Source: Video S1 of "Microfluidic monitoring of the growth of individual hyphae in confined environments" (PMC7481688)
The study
The authors culture two filamentous fungi, the soil isolate Talaromyces helicus and the model species Neurospora crassa, in a PDMS-on-glass chip in which an inoculation chamber and a second chamber are joined by 50 parallel microchannels (10 µm wide, 5.8 µm deep, 0.5 or 1 mm long). They film hyphae with or without perfusion of glucose mineral medium through the second chamber.

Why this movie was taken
It is part of the time-lapse monitoring of growth in several channels at once. The caption gives no species or condition; from the look of the hyphae it is probably T. helicus, and whether the chip was perfused is not stated. Transmitted-light greyscale images with no fluorescent marker; one field, with channels running left to right. The left edge is probably the inoculation chamber side. The paper gives one image every 10 min for T. helicus and every 5 min for N. crassa; no clock is readable here. Scale bar 50 µm.

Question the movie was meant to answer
How do hyphae extend along the confined channels over time, and how does this compare between channels?

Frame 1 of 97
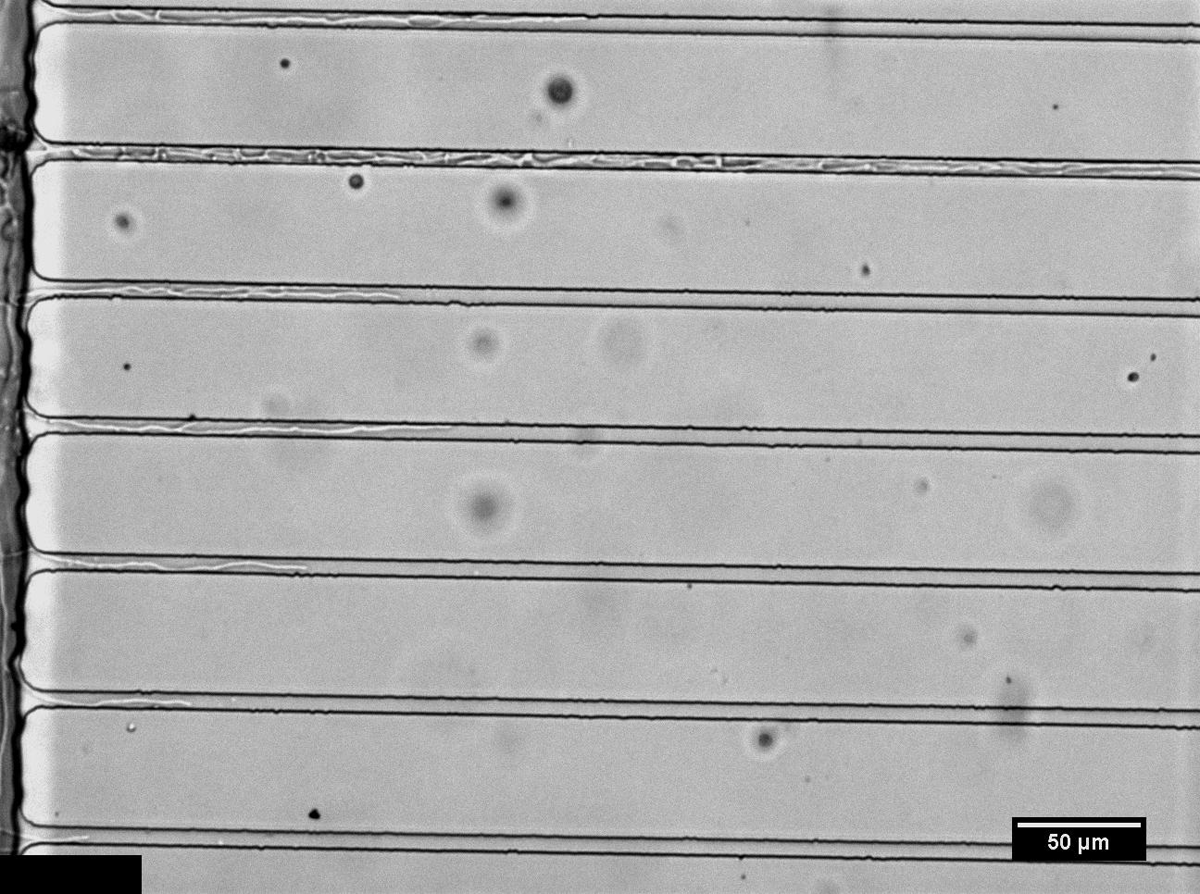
A filamentous fungus, probably *T. helicus*, is sending hyphae out of the mycelium on the inoculation side into seven confined channels. Each hypha is a walled, turgid tube that extends at its tip. In filamentous fungi generally, secretory vesicles carried along the cytoskeleton gather at the apex, often in a Spitzenkörper, and deliver membrane and wall-building enzymes. Turgor pushes the newly made, still soft wall forward, while older wall behind stiffens. Septa divide the tube but usually leave pores through which cytoplasm and nutrients can reach the tip, and branches set up new growing apices. None of that machinery is resolved here, so tip position is the readout, and the parallel channels test how far extension varies between hyphae meeting the same geometry.

Colonisation is already uneven. In five channels the leading hyphae end roughly 65 to 225 µm from the entrance, and in the lowest channel one has barely entered. These hyphae are much thinner than the 10 µm channel and weave gently along it, so they still have room sideways. The second channel is packed with wider, apparently branched or septate hyphae and its front has left the field; probably it was entered earlier or by a more vigorous hypha. A single frame cannot separate a head start from faster growth.

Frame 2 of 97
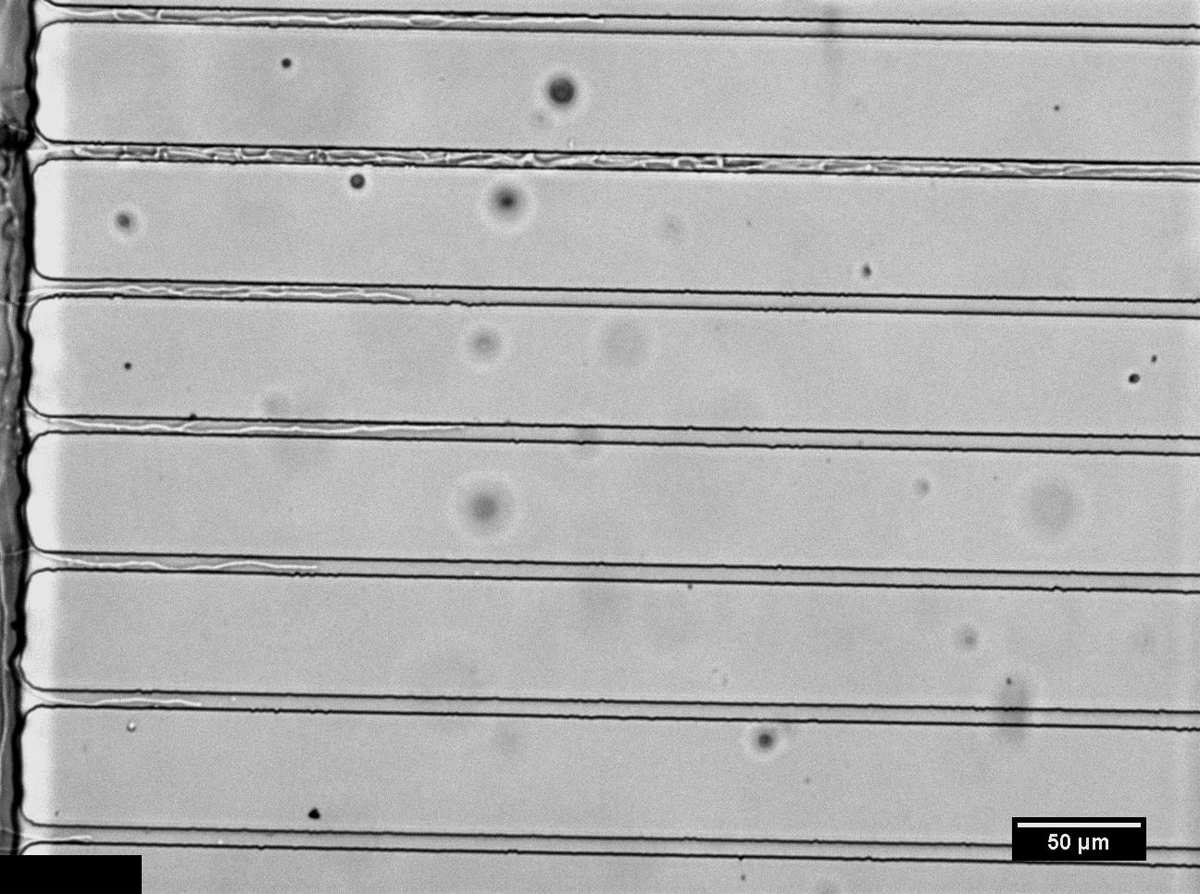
Five leading hyphae are extending at their tips and at similar speeds. Each apex in the top channel and in the third to sixth channels has moved about 4 to 6 µm deeper, while the bends in the hyphae behind stay in register. New length is therefore being added at or near the apex, as expected if turgor pushes forward a soft tip supplied by vesicles while the older wall stays rigid. At one image per 10 min this is roughly 0.4 to 0.6 µm/min, slow for *N. crassa* and so in keeping with *T. helicus*.

The short hypha in the sixth channel gains nearly as much as the longer ones, so the staggered fronts probably owe more to different entry times than to different speeds, although one interval is thin evidence. The lowest hypha shows no clear advance and may be pausing or growing too slowly to resolve. The crowded second channel keeps the same wall pattern, with its front still out of view.

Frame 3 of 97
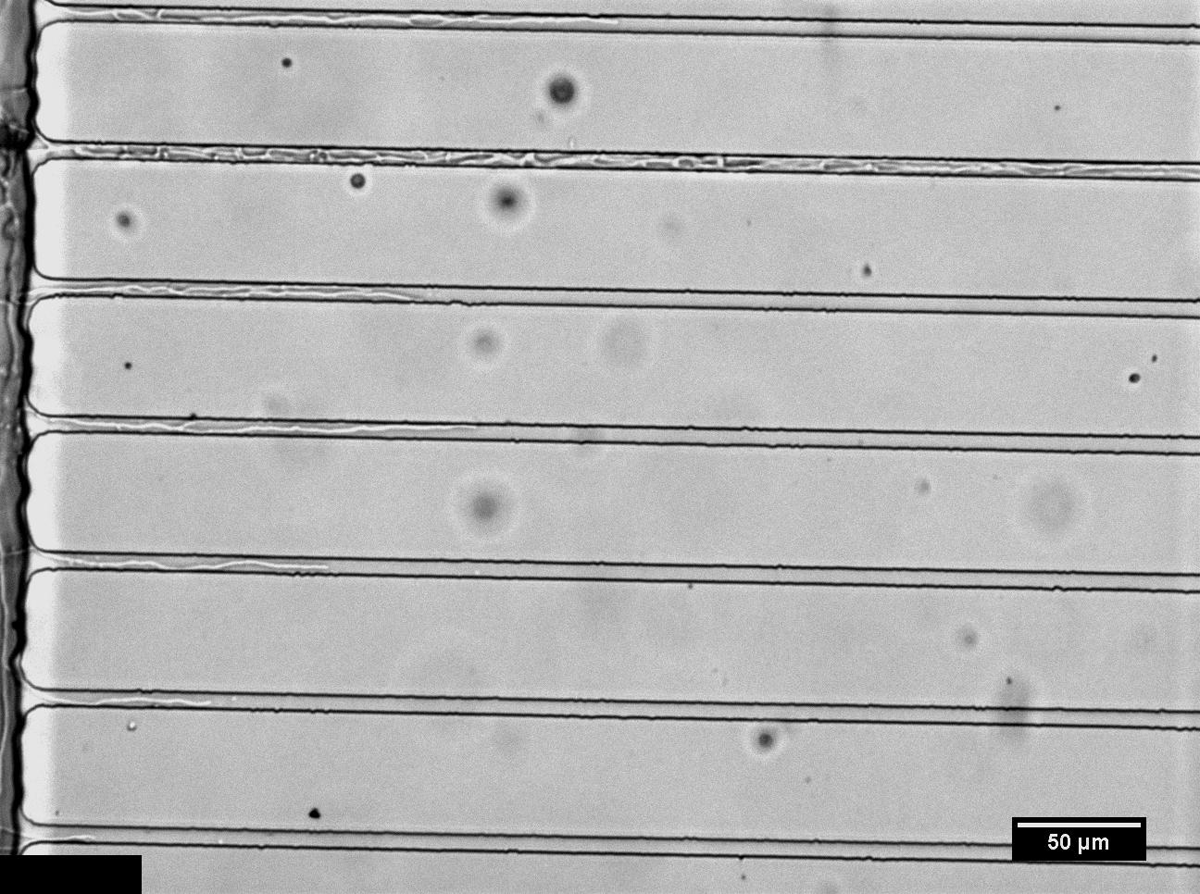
The leading hyphae keep up steady tip growth for a second interval. The apices in the top and third to sixth channels each move roughly another 4 to 6 µm deeper, while the bends behind them hold their place. Such even output suggests that vesicle and wall-material supply is keeping pace with turgor-driven expansion at each tip. The longest hypha, in the top channel, gains at least as much as the shorter ones, so the greater distance from the entrance is not visibly slowing it; supply probably comes through cytoplasm some way behind the apex as well as from the mycelium.

In the third channel the tip has converged on the side wall at a shallow angle and still advances, probably by being deflected along it. The lowest hypha may have gained about 2 µm, which favours slow growth over a full pause but is close to what can be resolved. The crowded second channel shows no clear rearrangement, as expected of mature, stiffened walls behind a distant front.

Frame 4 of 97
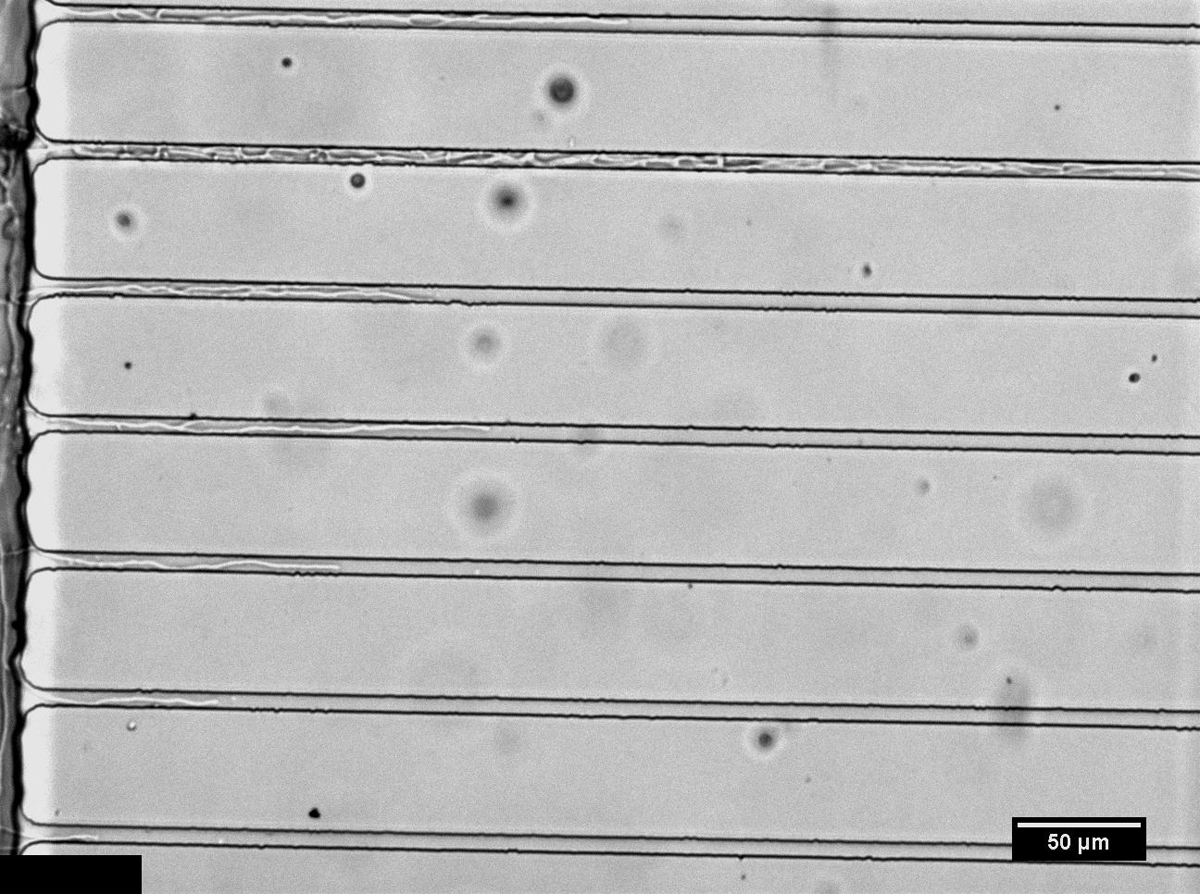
The leading hyphae keep extending at their tips for a third interval, with no sign of stalling. The apices in the top, fourth and fifth channels each gain about 4 to 5 µm, and the one in the sixth perhaps 3 to 4 µm, while the bends behind them stay put. The longest hypha gains no more than the shorter ones, so extension does not scale with the length of hypha inside the channel. That would fit tips fed mainly by a limited stretch of cytoplasm behind the apex, though this movie cannot show where the supply comes from.

In the third channel the tip still advances along the side wall, but its end merges with the wall edge, so any slowing there cannot be judged. The lowest hypha has gained another 1 to 2 µm. Two small gains in the same direction make slow growth likelier than a pause; its apex may be less well supplied or only recently established. The crowded second channel is unchanged.

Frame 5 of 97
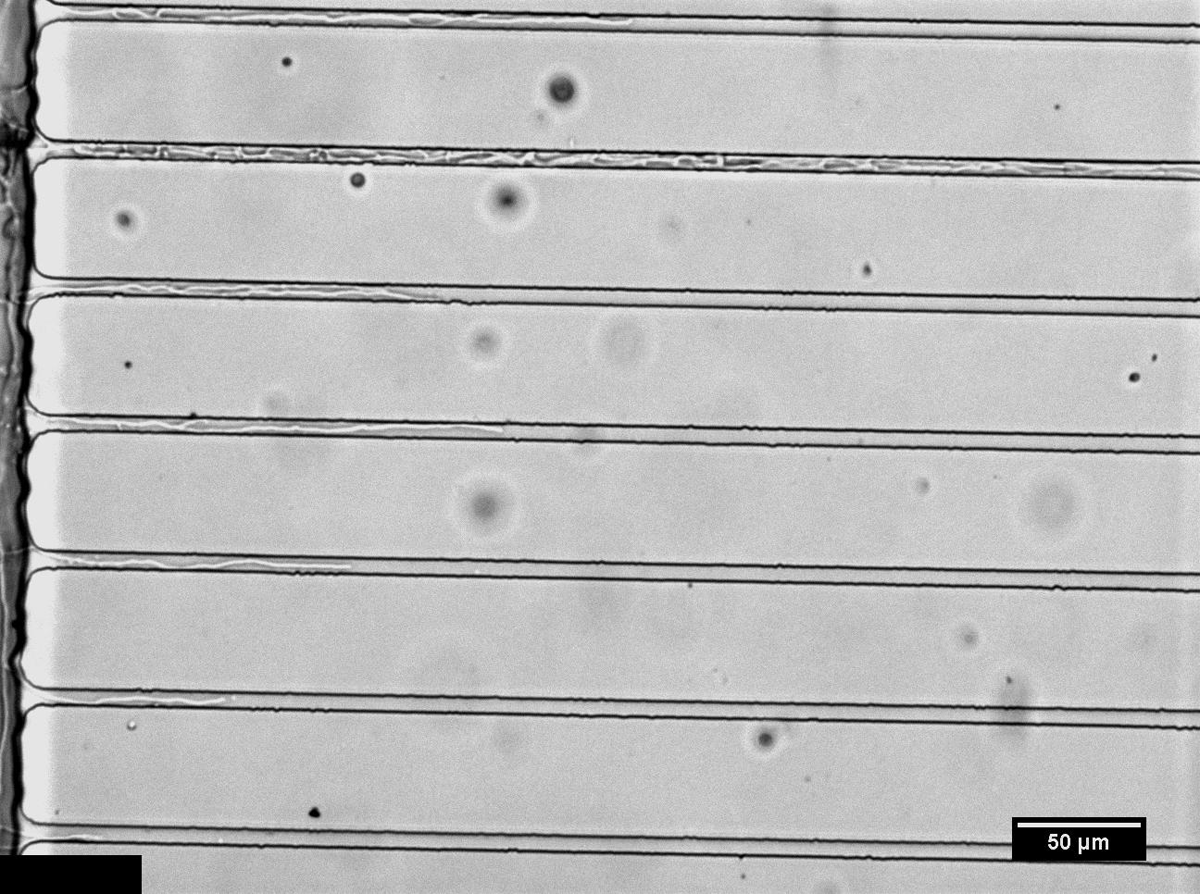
The leading hyphae continue to extend at their tips, but the gains are less even over this interval. The apices in the fourth and fifth channels add about 5 to 6 µm and the third and sixth about 3 µm, while the longest hypha, in the top channel, adds only about 2 µm as its apex bends toward a side wall. The shortfall could come from that change of direction, or from a brief dip in vesicle delivery or wall loosening at the apex; hyphae of other fungi are known to extend in pulses. One short step does not show that distance from the entrance is limiting growth.

The lowest hypha gains perhaps another 2 µm, though glare near the entrance makes its tip hard to place. The third apex still advances while running along the wall, so contact at this shallow angle slows it little, if at all. Bends behind the tips hold their place, consistent with stiffened older wall.

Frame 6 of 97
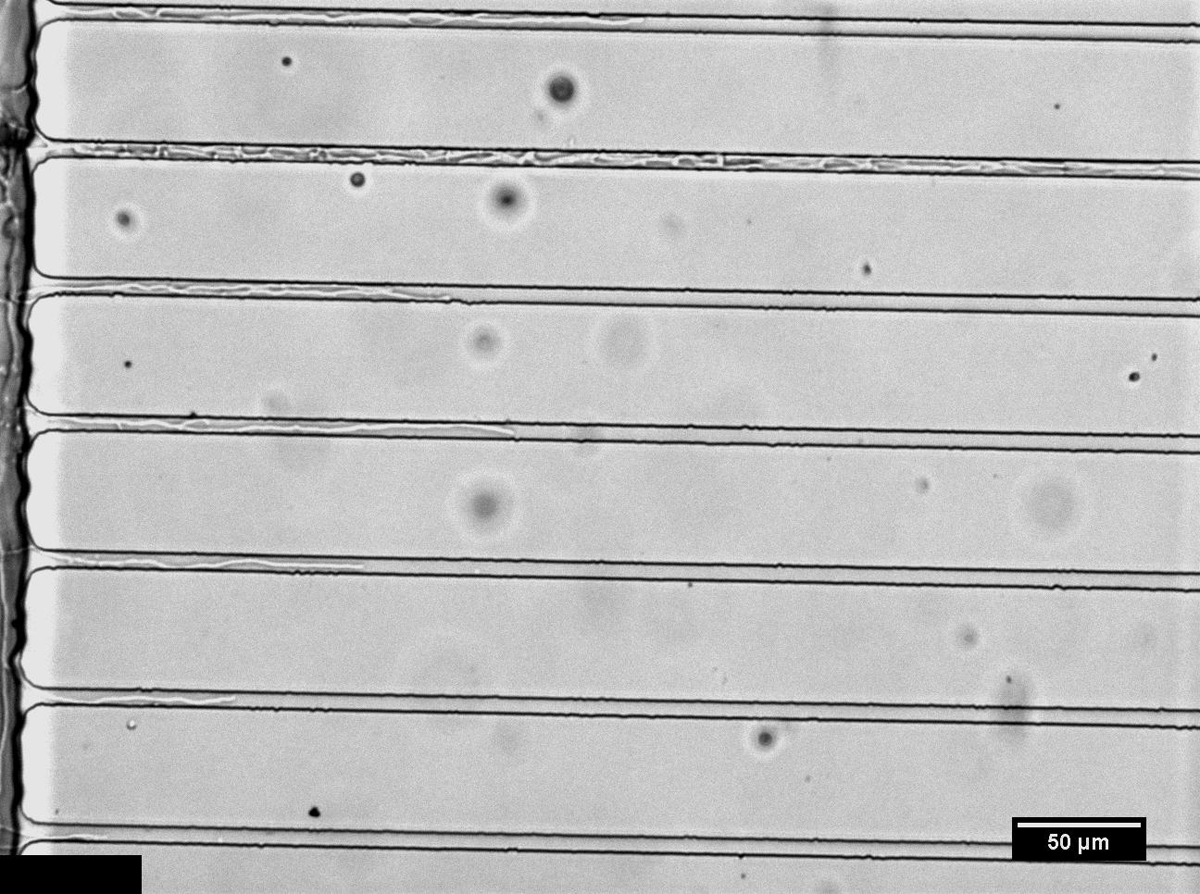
The longest hypha, in the top channel, is again extending at the pace of its neighbours. Its apex gains about 4 to 5 µm, as do those in the third, fourth and fifth channels, against about 3.5 µm in the sixth. The short step before was therefore a brief dip, not the start of a slowdown caused by distance from the entrance. Such small differences fit rates that fluctuate around a shared mean, perhaps through uneven vesicle delivery, although measurement error is similar in size.

In the third channel the apex begins to lift off the side wall it has been following, so contact has redirected it rather than stopped it; turgor and secretion keep extending the soft tip. In *N. crassa*, hyphae meeting a wall at a shallow angle slide along it and later recover their direction (PMC6613077). The lowest hypha adds only about 2 µm, remaining a slow grower. Deep in the packed second channel the walls are shifting slightly, the first hint that something is still growing among the older hyphae there.

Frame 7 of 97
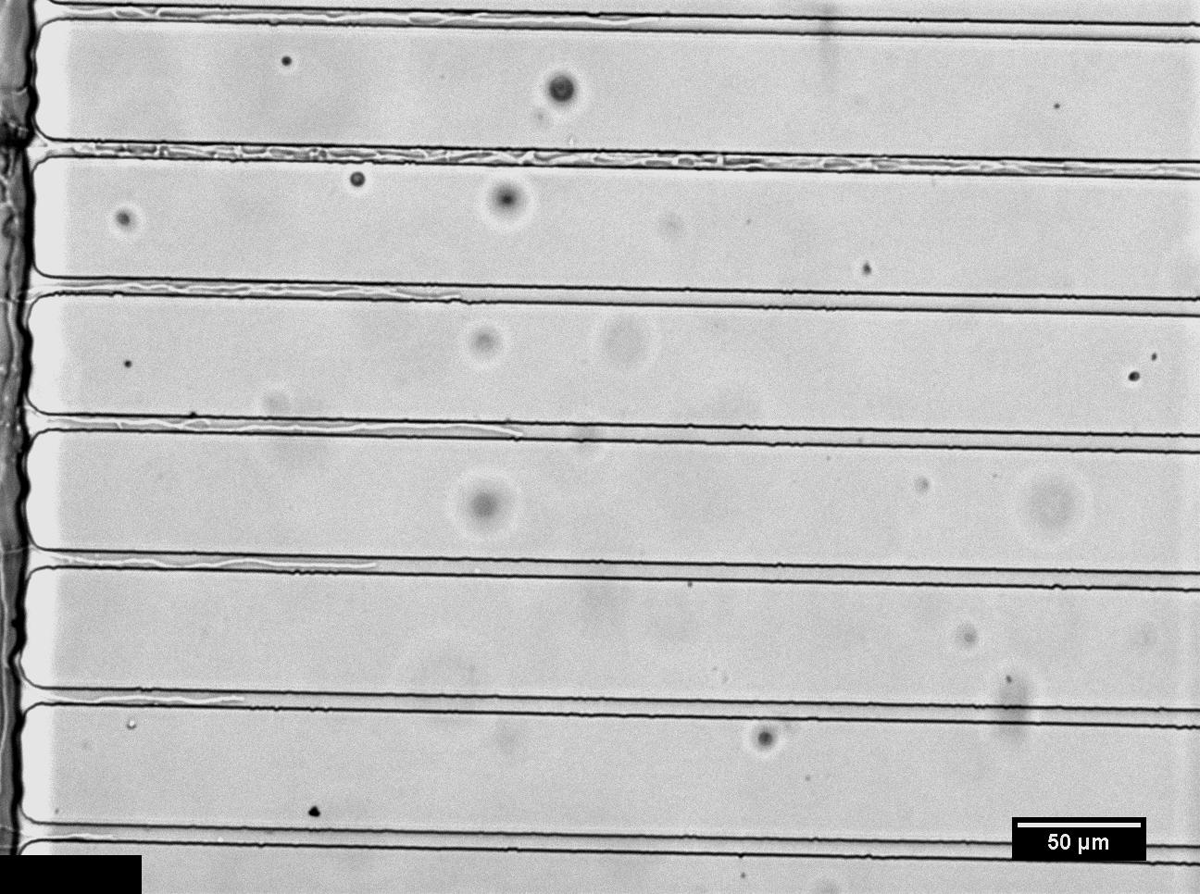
The five leading hyphae are still extending at their tips, and the longest is again not lagging: the apex in the top channel gains about 6 µm, as does the one in the fifth, against about 4 µm in the fourth and sixth. Faster and slower steps keep changing hands without following hypha length, which supports fluctuation at individual apices, perhaps from uneven vesicle delivery or wall loosening, over a supply limit set by distance from the entrance.

In the third channel the hypha gains roughly 5 µm more along the side wall, so its apex is growing at about its neighbours' pace while guided by that surface. The lowest hypha adds perhaps 3 to 4 µm, its largest step so far. It may be speeding up as a recently established apex builds its secretory supply, but its faint tip makes one step weak evidence. Bends behind the tips and the walls packed into the second channel stay in place.

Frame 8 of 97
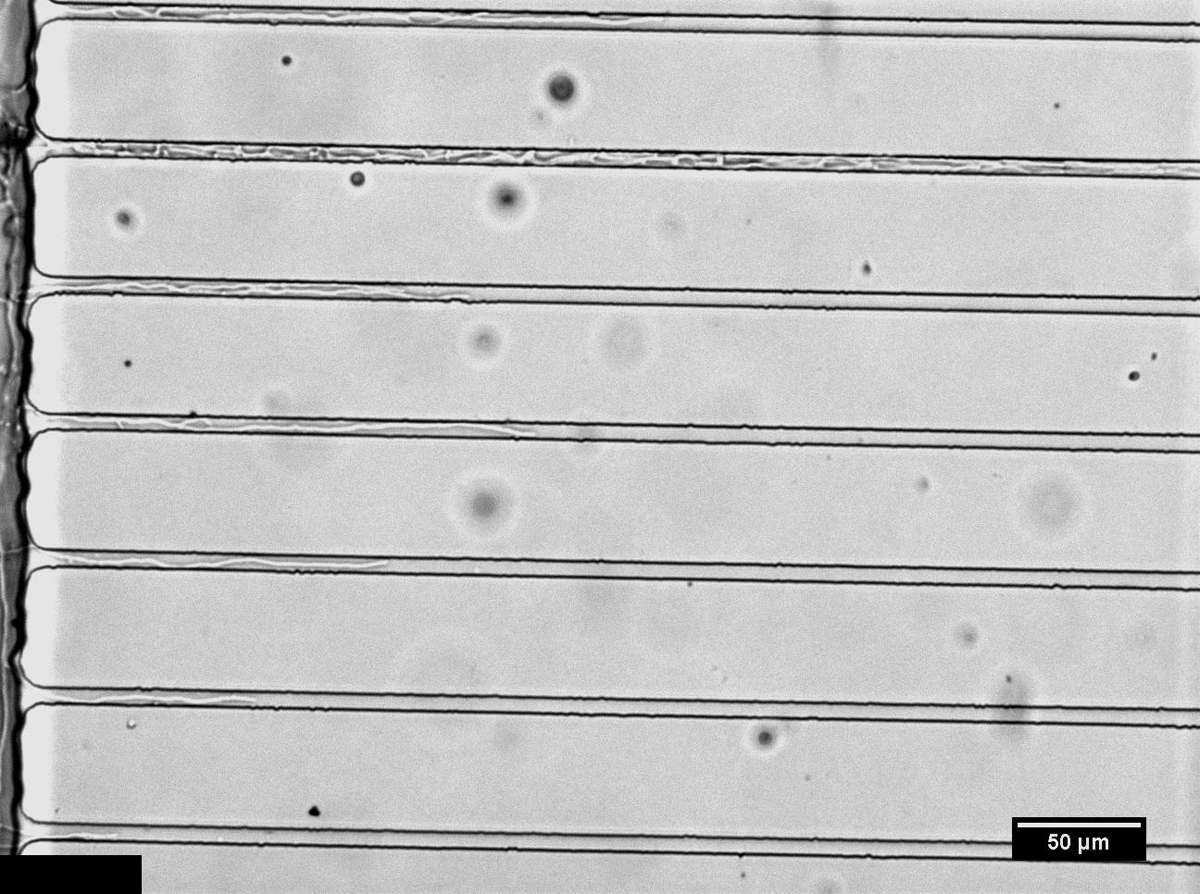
Four of the five leading hyphae are extending at nearly matched rates, with apices in the third to sixth channels each gaining about 4 to 5 µm. The longest, in the top channel, adds only about 2 µm as its tip closes on a side wall. Over the first seven intervals the uneven steps have averaged out: this hypha still leads the one in the sixth channel by roughly 165 µm, about the same gap as at the start. That favours different entry times over different speeds. If growth was always near 0.5 µm/min, such a lead would mean entering about five and a half hours earlier, assuming one image every 10 min.

The lowest hypha adds about 2 to 3 µm, so it has not clearly accelerated. The third apex, now past the wall it followed, keeps close to its neighbours' pace.

The packed second channel is not simply a mature, finished stretch. Far down it, a faint hypha is lengthening along one side wall past the older ones, so later hyphae or branches are still being fed through the crowd.

